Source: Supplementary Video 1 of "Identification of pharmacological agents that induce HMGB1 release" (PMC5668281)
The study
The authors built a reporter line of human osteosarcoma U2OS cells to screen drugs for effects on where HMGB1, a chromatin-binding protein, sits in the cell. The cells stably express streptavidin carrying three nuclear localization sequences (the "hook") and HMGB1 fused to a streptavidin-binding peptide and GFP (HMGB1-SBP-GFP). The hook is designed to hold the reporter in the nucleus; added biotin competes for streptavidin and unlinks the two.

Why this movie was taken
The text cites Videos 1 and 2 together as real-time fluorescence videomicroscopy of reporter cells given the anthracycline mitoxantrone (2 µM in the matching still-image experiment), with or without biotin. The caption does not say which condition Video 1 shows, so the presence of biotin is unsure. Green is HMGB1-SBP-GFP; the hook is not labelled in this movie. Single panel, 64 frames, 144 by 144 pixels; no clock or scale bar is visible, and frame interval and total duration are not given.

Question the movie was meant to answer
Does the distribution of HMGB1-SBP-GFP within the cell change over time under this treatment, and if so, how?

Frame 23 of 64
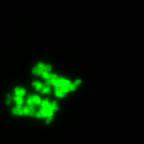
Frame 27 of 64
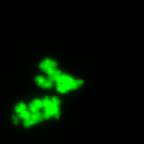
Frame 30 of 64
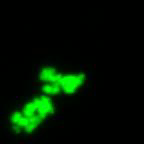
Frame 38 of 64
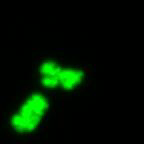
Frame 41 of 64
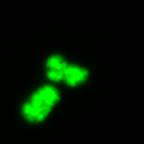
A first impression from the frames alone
Reporter stays on chromatin after nucleoplasm-like spaces empty, so a soluble NLS hook alone may not explain retention. Seen: by about frames 17-20 the gaps between clumps darken strongly, later gaps are nearly as dark as cytoplasm, and the reporter stays on the condensed masses to frame 64 with no visible cytoplasmic signal. Known: an NLS retains a soluble protein only while import and the nuclear envelope work; HMGB1 binds DNA, and streptavidin is tetrameric. Inference: a freely floating hook-reporter complex should fill the gaps in an intact nucleus, or escape if the envelope opened. Neither is seen, so retention here may depend on chromatin. One possibility is a multivalent effect: one tetramer could carry several HMGB1 copies plus basic NLS peptides, and so hold on to DNA far more tightly than single HMGB1. The tether might then act as a chromatin anchor or crosslinker, a different mechanism from nuclear import and a possible confounder of the assay. The clumping also reported for Video 2 argues that the hook is not needed for condensation itself.

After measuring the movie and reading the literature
Nuclear hook may also hold HMGB1 on chromosomes
A molecular hook meant to keep the protein HMGB1 in the nucleus seems also to hold it on chromosomes: in two dividing cells with the hook apparently attached, far less HMGB1 spread into the cell than in two dividing cells where it was apparently released.

HMGB1 binds DNA loosely and normally escapes easily. The assay ties fluorescent HMGB1 to streptavidin carrying nuclear import signals; biotin cuts the tie. The question is whether the tie merely confines HMGB1 to the nucleus or also holds it on chromatin.

The tests that would settle this, labelling hook, DNA and envelope, FRAP, and a monomeric hook, cannot be run on these movies. Biotin status is inferred from whether nuclear dots dissolve and from the text.

In Video 1, retention is real in 2 of 2 nuclei: signal clearly outside the masses stays below 1%, though the masses saturate. Gaps darken relative to clumps until about frame 25, then the ratio recovers. They are not nearly as dark as cytoplasm, and blur from the clumps could account for what remains. Video 1 therefore cannot show whether a dissolved pool exists or whether the envelope is intact. Fig. 1 shows the hook in dots, so it is not a simple soluble protein.

Video 2, whose dots dissolve, shows that clumping and early retention do not need the tie; then 2 of 2 cells flood. Ordinary binding to dying chromatin is thus a strong rival for Video 1, and doxorubicin can strengthen HMGB1 binding without a hook.

Mitosis is the better test, because the envelope opens and import cannot retain anything. At one common threshold, signal off chromatin is 6-12% in 2 of 2 mitotic cells of Video 3, where dots persist, and 23-49% in 2 of 2 of Video 4, where they dissolve. The surrounding ring is 3-5% of chromosome brightness against 29-42%. Three results weaken this. Video 4 already had more signal outside its nuclei (13-16% against 2-3%), so its fold rise is no larger. Reporter stays bright on Video 4 plates. One movie per condition cannot exclude differences between cells.

The paper reports that mitotic HMGB1 is cytoplasmic only once unlinked. What is added is the measured retention and the inference that something other than import holds the reporter with chromosomes. Binding by basic charge is a published possibility; a partner immobilising HMGB1 also has precedent. Insoluble hook assemblies remain possible, and multivalency is untested.

I put hook-dependent retention on mitotic chromosomes at about 65%, and as the cause in Video 1 at about 40%. Consequences for the screen are not shown: Fig. 5 finds release by the main hits without any hook, while Fig. 4 shows some release despite it.

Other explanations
1. Ordinary HMGB1 trapping in dying condensed chromatin (about 35% as main cause in Video 1). For: Video 2, with dots dissolved, also clumps and compacts to f55; doxorubicin at 4.5 µM or less increases HMGB1 binding without a hook. Against: 2 of 2 Video 2 cells flood at f56-57, and hookless GFP-HMGB1 rises in cytoplasm about 2-fold with MTX at 24 h (Fig. 5). Video 1 may simply end before lysis.
2. Hook as insoluble nuclear assemblies that travel with chromosomes, not DNA binding (about 25% in mitosis). For: Fig. 1 shows hook dots with or without biotin, so the 'soluble hook' premise is weak. Against: Video 3 reporter fills whole anaphase plates. Not excluded without a hook label.
3. Intact envelope plus import (about 20% in Video 1). Not excluded there; cannot act in open mitosis.
4. Expression or leak difference between the two movies, since Video 4 had more cytoplasmic signal beforehand (about 10%). One movie per condition cannot exclude it.
5. Display: saturation and blur distort gap depth; they do not explain the Video 3/4 ring difference.

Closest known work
Nearest: PMC5668281 (source, opened). Same cells and the same outward fact, that mitotic HMGB1 is cytoplasmic only when unlinked. Left as new: a measurement of how little leaves the chromosomes with the hook attached (2 cells against 2), and the inference that import cannot explain it.
PMC6353955 (opened): positive charge, with or without NLS function, raises YPet on mitotic chromosomes. Same possible physics; no streptavidin hook or HMGB1.
PMC10519595 (opened): adenovirus protein VII immobilises HMGB1 in chromatin. Same idea of a partner; different partner.
PMC9110345 (opened): doxorubicin at 4.5 µM or less strengthens HMGB1 binding in U2OS without a hook; higher doses weaken it. Supports rival 1.
PMC5260877 (opened): HMGB1 can be released complexed with chromatin in secondary necrosis. Background.
PMC6787181 (listing only, not opened): RUSH as an artificial tether.

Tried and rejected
Gap emptiness as evidence against a soluble hook: rejected, blur-limited. Total signal late in Video 1: unusable, up to 40% of object pixels clipped. First Video 3/4 comparison used unequal thresholds (110 and 165) and gave 36-61% for Video 4; repeated at equal thresholds the figure is 23-49% at 110, and the earlier range is withdrawn. Fold change over interphase: did not favour the hypothesis. Clipped cytoplasm in Video 1: unlikely for strong release, zero pixels are about 1% or fewer; late Video 2 has 61-73% zeros, so its faint signal may be lost. Idea that screen hits are hook artefacts: weakened by Fig. 5. Searches for a chromatin-crosslinking RUSH hook found none, and early HMGB1 mitosis or apoptosis papers were not found, so absence in print is not claimed.

